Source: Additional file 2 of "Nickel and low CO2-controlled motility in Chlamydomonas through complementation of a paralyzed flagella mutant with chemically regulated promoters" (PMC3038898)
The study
The authors work with the unicellular green alga Chlamydomonas reinhardtii. The pf14 mutant has paralyzed flagella because of a premature stop codon in the gene for radial spoke protein 3 (RSP3). They put an HA-tagged RSP3 gene into pf14 under chemically regulated promoters (CYC6, induced by nickel; CAH1, induced by low CO2) or a strong constitutive promoter (PSAD), and score cells for swimming.

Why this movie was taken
It shows one CYC6:RSP3-HA transformant of pf14, 48 hours after nickel was added (25 µM in the paper's standard protocol); a companion movie shows a PSAD:RSP3-HA transformant. Single panel, 10X objective, inverted microscope; cells appear bright on a dark background. The illumination mode is not stated and no fluorescent marker is described. No scale bar. The printed clock goes from 16:00:16.126 to 21:00:21.548; its first field repeats the seconds, so the clip probably lasts about 5.4 s, but this is not confirmed.

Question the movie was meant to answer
Do any cells in this nickel-treated transformant swim, and if so, how many and how do they move?

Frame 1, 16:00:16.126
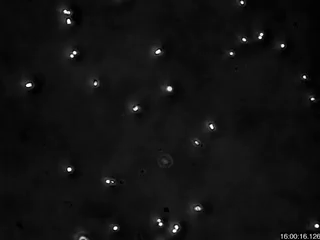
Each Chlamydomonas cell normally swims with two anterior flagella, whose outer and inner dynein arms slide the nine outer doublet microtubules past one another. In wild-type axonemes, radial spokes project from these doublets toward the central pair and relay signals that regulate which dyneins are active, allowing the sliding to become a coordinated bend. RSP3 anchors the spoke to the doublet, so pf14, lacking it, builds flagella that do not beat effectively. Here nickel should have switched on the CYC6 promoter 48 hours ago; any cell that makes enough RSP3-HA, imports it into its flagella and assembles spokes there should regain swimming. The cells thus report transgene expression through movement, and cell-to-cell differences would show how uniformly rescue occurs.

At this moment the population is sparse, about two dozen single cells or close pairs, most in focus together, as expected if they have probably settled on one surface. The pairs may be sister cells that have not separated or neighbours that stuck together. One cell below the centre is a faint ring, so it lies at another depth and could be swimming or merely suspended. Flagella are not resolved, and a single frame cannot reveal motility; displacement against these stationary-or-not neighbours will decide it.

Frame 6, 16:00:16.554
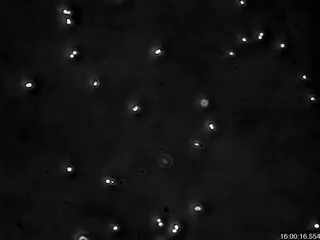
At least one cell has regained propulsive flagellar beating. The cell near the centre travels roughly five of its own body lengths in about 0.43 s, and since nearly every neighbour stays put, flow or stage drift cannot account for it. If the cell is about 10 µm long, that is around 100 µm/s, in the range known for wild-type swimming. Such speed suggests that enough RSP3-HA has reached its axonemes for radial spokes to coordinate the dyneins, although neither protein nor beat is visible here. Its path bends, and it ends as a dim ring, so it is probably also swimming out of the focal plane.

A second cell, lower right of centre, pivots and shifts slightly without going anywhere. It may be tethered with weakly active flagella, or merely loosely attached. The out-of-focus ring cell noted earlier holds still, so it is not swimming now. Rescue therefore looks uneven, though stationary cells could also be stuck or resting.

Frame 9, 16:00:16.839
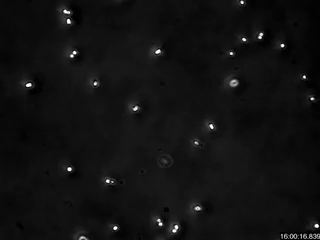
The swimming cell keeps up its propulsion, so its flagella are beating in a sustained way rather than giving an isolated twitch. It covers another four to five body lengths in about 0.29 s, at least as fast as before and still plausible for wild-type swimming, though without a scale bar the speed is approximate. Its course first swings counterclockwise by about 50 degrees, continuing the bend of its earlier path, and then about 30 degrees clockwise. A changing difference in drive between its two flagella would steer it this way, but so would the helical path that Chlamydomonas normally follows while rotating about once or twice a second (PMC7617974), and this short track cannot separate them. Its image also becomes brighter and better defined, so it is probably nearing the focal plane again, not continuing away from it as I suggested.

The small cell lower right of centre keeps pivoting almost in place, probably more than thermal motion would turn a cell this size, so weak beating while tethered becomes more likely. The other cells stay put: still only one clear swimmer.

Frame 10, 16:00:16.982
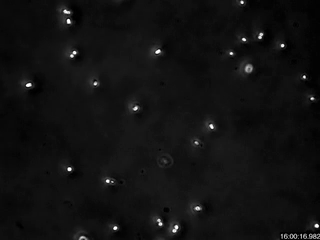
The swimmer's flagella keep driving it without a pause: it covers a little over two body lengths in 0.143 s, about the same speed as over the last interval. Wild-type cells beat at roughly 50–60 Hz, so at that rate this step would take about seven to nine strokes, which supports continuous beating by working axonemes. The cell passes between its stationary neighbours without visibly touching them.

Its outline changes from a tilted oval to a rounder ring, perhaps because the body is rolling or tilting. Wild-type cells turn about twice a second, so a quarter turn would fit, but a change of depth could look similar. Because it remains a ring, my suggestion that it was nearing focus gains no support here.

The cell lower right of centre does not visibly pivot this time, so any weak beating is probably intermittent, and loose attachment remains possible. No other cell has begun to swim.

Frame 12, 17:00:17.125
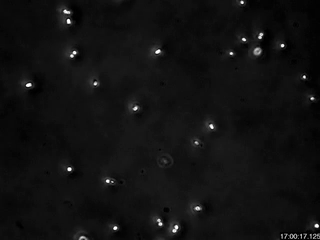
The swimmer's axonemes keep beating productively: it advances another two or so body lengths in 0.143 s, nearly the same as in the last interval. The steady pace suggests that its rescued flagella are not stalling repeatedly. The modest displacement also supports reading the clock's jump from 16 to 17 as a second, not an hour.

The cell remains a ring of similar size, so it is probably swimming nearly parallel to the settled cells at a different depth. The ring's dark centre becomes more slanted, compatible with body roll but too weak to prove it. It now approaches a stationary pair without visible contact.

Nickel can inhibit ciliary motility at higher doses in other organisms, such as Paramecium; this cell shows that the treatment here does not prevent swimming. The formerly pivoting cell is still, and no other cell moves, so rescue still appears uneven.

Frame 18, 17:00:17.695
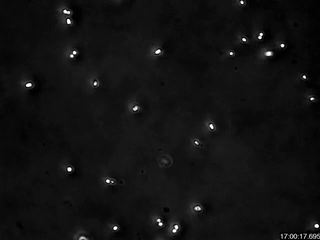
The swimmer interrupts its steady lateral travel. For about 0.43 s it shifts back and forth by less than a body length beneath the stationary pair, then covers about one and a half body lengths in the last 0.143 s, passing on beyond the pair. The stall corrects my earlier picture of uninterrupted progress parallel to the settled cells.

Meanwhile the cell changes from a ring to a compact, round spot, then to an oval lying along its new course. The simplest reading is that it turned toward or away from the viewer, neared the focal plane end-on, then levelled out while its flagella kept beating. It may instead have met a surface or paused and reoriented. The slight reversal, spread over two successive steps, also recalls the avoidance response, in which calcium entry switches Chlamydomonas briefly to backward swimming, but no flagellar waveform is visible to test this. The rapid departure shows that propulsion was not lost.

The cell lower right of centre rocks again, by about 20 degrees one way and then back, so weak intermittent beating remains possible. No second cell swims away.

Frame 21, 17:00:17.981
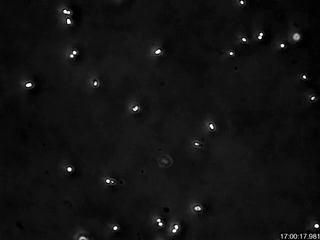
The swimmer's flagella keep delivering propulsion after the stall: the cell covers slightly more than two body lengths in each 0.143 s step, so full pace has returned. It passes close beside a stationary cell without shifting it, and its change from a sharp oval to a dim disc, then a ring, suggests it is climbing or diving out of focus. The course bends counterclockwise by nearly 40 degrees in the last step, the same sense as most of its path before the stall. A modest bias in drive between the two flagella is therefore possible, but one earlier bend went the other way, so helical swimming or steering remains as good an explanation.

The cell lower right of centre swings by about 30 degrees, mostly in the last step, far more than thermal rotation should produce. Near the field's edge, another cell also turns by some 20 degrees and nudges sideways, while cells closer to the swimmer hold still, so its wake is not the cause. Both are probably tethered with some flagellar activity. Flagellar gliding, which persists in paralyzed mutants at about 1 µm/s (PMC3679542), would probably be too slow. Partial rescue may therefore extend beyond the single free swimmer.

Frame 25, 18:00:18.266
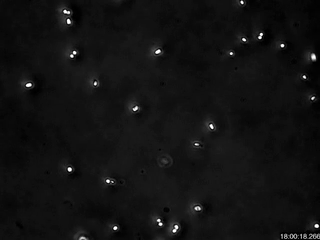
The swimmer makes another sharp turn and then accelerates away, so its rescued flagella can reorient the cell without losing drive. In the first 0.143 s it moves laterally only about one body length while changing from a ring to a bright oval that already points along its next course. In the following 0.143 s it covers roughly two and a half body lengths that way. It probably spent part of the slow step moving through depth toward the focal plane, although real slowing during the turn is also possible. I suggested it was leaving focus, but it has come back.

The course swings clockwise by nearly 120 degrees over the two steps, after a path that bent mostly counterclockwise. This argues against a fixed imbalance between the flagella. Helical swimming or active steering is likelier, and this projection cannot separate them.

The cell lower right of centre changes very little, and the edge cell that nudged earlier keeps its new orientation. Any weak beating there is intermittent, and there is still only one free swimmer.

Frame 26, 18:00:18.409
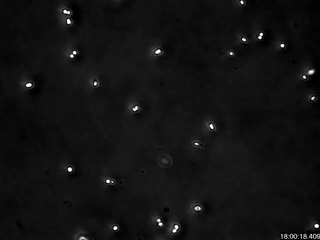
The swimmer's flagella drive it forward while swinging it through a tight turn. It advances about two body lengths in 0.143 s, close to its usual pace, yet its long axis rotates by roughly 70–80 degrees. The displacement suggests a continued clockwise turn, although front and rear cannot be distinguished. At a wild-type beat rate this would take only seven to nine strokes, so the two flagella probably pushed unequally for several beats. In other studies, Chlamydomonas turns sharply when its flagella slip out of synchrony. Helical motion seen in projection, or steric or hydrodynamic interaction with a surface, could also contribute.

The swimmer stays bright but soft-edged, so it is probably just outside the focal plane. It ends beside a stationary cell that neither shifts nor turns, giving no sign of a collision.

The tethered cell near the centre barely changes, and no second cell swims free.

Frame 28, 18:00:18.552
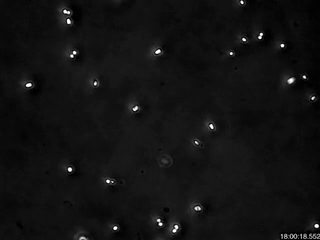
The swimmer's flagella are pulling strongly again after the tight turn. The cell covers about two and a half body lengths in 0.143 s, almost along the axis it had just taken up, so the last step was a real reorientation of the body and the end facing the interior of the field is the leading, flagellated one if it is swimming forward. Its axis changes by only 10 degrees or so this time, so the two flagella are probably pulling nearly equally again.

A straight track would overlap the stationary cell it had been beside, yet that cell neither shifts nor turns. With its soft edges, this suggests that the swimmer passed at another depth, though it could have curved around.

The tethered cell near the centre pivots again, by about 25–30 degrees, while its neighbour stays still. This renewed movement supports weak, intermittent flagellar beating, although loose attachment is not excluded. No second cell swims free.

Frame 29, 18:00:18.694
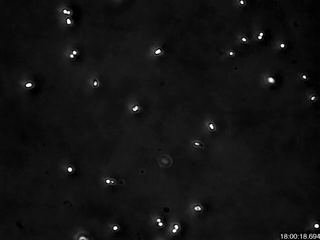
The swimmer's flagella steer it through a second tight turn without slowing. The cell covers about two and a half body lengths in 0.143 s while its long axis rotates roughly 60–70 degrees clockwise. Its net path lies about midway between the old and new axes, as expected if it followed a smooth arc, which supports the leading end inferred last time. The nearly equal pull I proposed was therefore brief. Clockwise turns now recur, so a transient bias between the flagella or a surface effect regains some weight, although the earlier counterclockwise bends still argue against a fixed imbalance. The cell also looks shorter and rounder, so it may be tilting through depth as in helical swimming.

The tethered cell near the centre swings back by about 30 degrees, almost exactly undoing its last pivot, with its end beside a stationary speck moving least. The out-and-back swing within two steps suggests an attachment there that pulls the cell back after a brief push, and adds to the case for weak beating. No second cell swims free.

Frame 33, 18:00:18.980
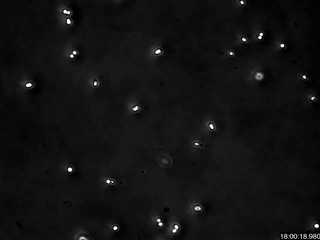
The swimmer's steady lateral travel breaks off again, probably because its flagella are now driving it through depth. In the first 0.143 s it moves about one and a half to two body lengths toward the interior of the field, roughly along its previous long axis, which supports the leading end inferred earlier. In the next 0.143 s it hardly moves sideways, yet its image keeps changing, from a bright oval to a dim disc and then to a round ring with a dark centre. A cell turning its long axis toward or away from the viewer and leaving focus would look like this.

A brief pause is the main alternative, since end-on rotation could also alter the image. Like the earlier stall, this shows why lateral speed underestimates swimming in three dimensions. It does not by itself indicate failing axonemes.

The tethered cell near the centre stops pivoting, so its movement remains intermittent. No second cell swims free.

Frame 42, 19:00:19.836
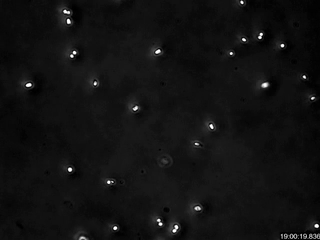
The swimmer stays in one small region, but its flagella have not failed: it follows a counterclockwise loop about two body lengths across. It drifts only about one body length in the first 0.29 s, nearly stops for 0.14 s, then speeds up to nearly two body lengths in one 0.143 s step before turning again. It ends little more than one body length from its start.

Its image passes through a broad, sharp-edged ring while it barely moves, then runs through the last sequence in reverse, from ring to dim disc to bright oval. This supports the earlier reading of a trip through depth and suggests the cell is now coming back toward focus. It may have swum a steep, partly vertical turn, or met a chamber surface and turned away; a real pause is also possible. The counterclockwise loop again argues against a fixed clockwise bias between the flagella.

The tethered cell near the centre barely changes. The edge cell that turned earlier swings back by nearly 20 degrees early in this interval, which fits weak, intermittent beating on an attachment, though loose attachment alone is possible. No second cell swims free, so rescue of free swimming still shows in only one cell here.

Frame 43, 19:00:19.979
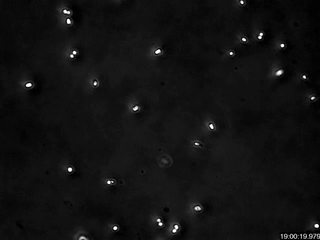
The swimmer's flagella have brought it out of the loop at nearly full lateral pace: it covers a little over two body lengths in 0.143 s, close to its usual step, though it has gone slightly faster on earlier runs. Such an immediate return makes a failing axoneme an unlikely cause of the preceding slow spell and fits better with a steep turn through depth, though a brief pause followed by a restart is still possible.

The cell's long axis tilts another 10–20 degrees counterclockwise and now lies close to its direction of travel, so most of its thrust is probably directed within the plane again. Its outline is also slightly slimmer and stays well defined, as expected if it remains near focus. With only a modest turn this time, its two flagella are probably pulling nearly equally.

The tethered cell near the centre does not pivot, and no second cell swims free.

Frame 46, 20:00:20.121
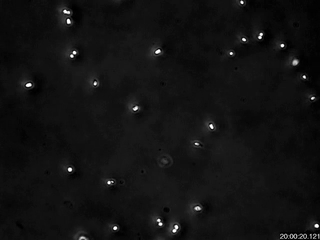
The swimmer's flagella hold full thrust along a nearly straight course: the cell covers a little over two body lengths in 0.143 s, almost exactly along the long axis it had in the last frame. Two consecutive steps at this pace after the loop support the view that its axonemes were working throughout the slow spell, and the alignment of axis and path suggests its two flagella pulled nearly equally this time.

The cell's outline shortens into a rounder, dimmer, softer disc, so it is probably tilting its long axis through depth and leaving focus again. That reverses the approach toward focus I described last time; body roll along a helical path could contribute.

The swimmer enters the gap between two stationary cells, and neither shifts or turns although both lie only about two body lengths away. They are probably firmly attached, or at another depth. The tethered cell near the centre stays still, and no second cell swims free.

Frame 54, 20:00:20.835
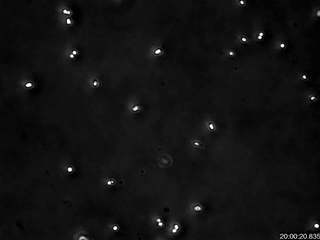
The swimmer's flagella carry it to the edge of the field with one brief interruption. It covers about two body lengths in each of the first two 0.143 s steps, bending clockwise, then barely moves sideways for the next 0.143 s. It sets off again about 70 degrees counterclockwise from its last heading, at nearly the same pace, before bending clockwise once more.

During the stall its image changes from a dim disc to a brighter, more compact spot, then to a slender oval along its new course. As in earlier stalls, this suggests a steep turn through depth back toward focus, though a real pause and reorientation remains possible. The alternating bends fit helical swimming or steering. Stalls recurring at irregular intervals fit a simple helix less well, so surface encounters or incompletely rescued flagella could contribute.

The tethered cell near the centre stays still, and no second cell swims free.

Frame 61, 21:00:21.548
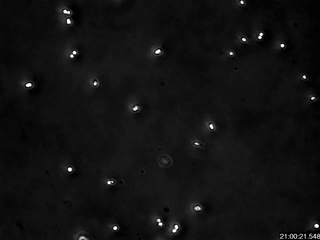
The swimmer's flagella carry it out of the field: it advances at least one more body length in the first 0.143 s, shows only as a dim, broader shape partly cut off at the corner of the field, probably leaving focus, and is gone by the next clock step. It was therefore still being driven at the last sight of it, with no sign of progressive failure over nearly 5 s, although its final pace cannot be measured because only part of the cell is in view.

The tethered cell near the centre becomes active again, so its stillness was only a pause. It swings roughly 20 degrees and returns within about 0.3 s, as if weak strokes pushed against an elastic attachment, though its flagella remain unseen.

Every other cell stays put, including the out-of-focus ring cell. One free swimmer among about two dozen cells fits uneven rescue, perhaps through variable CYC6-driven RSP3-HA or spoke assembly. However, stuck or resting cells could hide rescued flagella, and without an untreated comparison this clip cannot show that nickel caused the swimming.

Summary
Radial spokes relay signals from the central pair to the dyneins, helping turn microtubule sliding into an effective beat. Without RSP3, pf14 lacks spokes and its flagella are paralyzed. RSP3-HA made from the CYC6 promoter should restore spokes, so swimming is an indirect readout of rescue.

Over about 5.4 s, one cell swam among roughly 26 single cells or close pairs. From 16.126 it travelled fast, often two to two and a half body lengths per 0.143 s, about 140–175 µm/s if the visible outline is a 10 µm cell. Its path bent mostly counterclockwise until it stalled near a pair before 17.695. It then turned sharply clockwise from 17.981 to 18.694 and slowed near 18.980. By 19.836 it had made a small counterclockwise loop; it then returned to full pace, stalled once more before 20.835 and had left the field by 21.120. Focus changes suggest that steep swimming through depth contributed to these stalls.

One apparently tethered cell pivoted intermittently between two orientations, and an edge cell turned by 17.981 and partly back soon after 18.980. One member of a close pair crept about a quarter of a body length, mostly between 18.4 and 20.3. The other cells barely moved.

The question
Yes: one cell clearly swims freely, and no second free swimmer appears. It starts near the centre at 16.126, lies below a pair at 17.125, reaches a cell near the edge at 18.409, is back in the interior by 19.836 and is absent at 21.548. It moves quickly along a curved path with abrupt turns and brief slow spells, while its neighbours stay put.

The movie answers this clearly for free swimming in this field, but only partly for the population. In the companion PSAD:RSP3-HA clip most cells move: of about 107 bright images at its start, only about a dozen places stay occupied to the end, against 22 of 23 measured here. So pf14 cells carrying this transgene can swim in large numbers, and the low count here fits weaker or patchier rescue. About half of the PSAD cells nevertheless hardly move over three successive steps, so stillness need not mean paralysis. Stuck or resting cells here could hide rescued flagella, and weak pivoting is ambiguous. Without an untreated control, the clip cannot show that nickel caused the swimming.

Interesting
1. Free swimming looks nearly all-or-none: one cell keeps full pace while most do not move. If the two clips share scale and timing, its usual step is longer than that of nearly all steadily tracked PSAD swimmers, so its axonemes show no sign of partial rescue. CYC6 expression or spoke assembly may vary, with a threshold for propulsion; nickel induction of CYC6 is known to be weak in some strains (PMC2527658). Adhesion, leaky expression or reversion could also explain it. The contrast is certain, its cause is not. Anti-HA staining of cells whose motility was recorded, with untreated controls, would test it.

2. The swimmer stalls irregularly and turns both ways, then quickly regains speed. Movement through depth, surface encounters, loss of flagellar synchrony or incomplete spokes could each contribute. I am confident of the turns, moderately so of depth changes. Three-dimensional tracking and high-speed flagellar imaging against wild type would separate these.

3. The tethered cell repeatedly swings about 20–30 degrees and back, and the edge cell turns and partly returns. This may be weak beating in partly rescued flagella that cannot free the cell; loose attachment remains possible. The slow creep in the close pair is near 1 µm/s, the speed of flagellar gliding, which needs no beating and persists in paralyzed mutants (PMC3679542), so it is not evidence of rescue. Confidence is low to moderate. Imaging flagella on held cells, alongside untransformed pf14 with nickel, would test it.

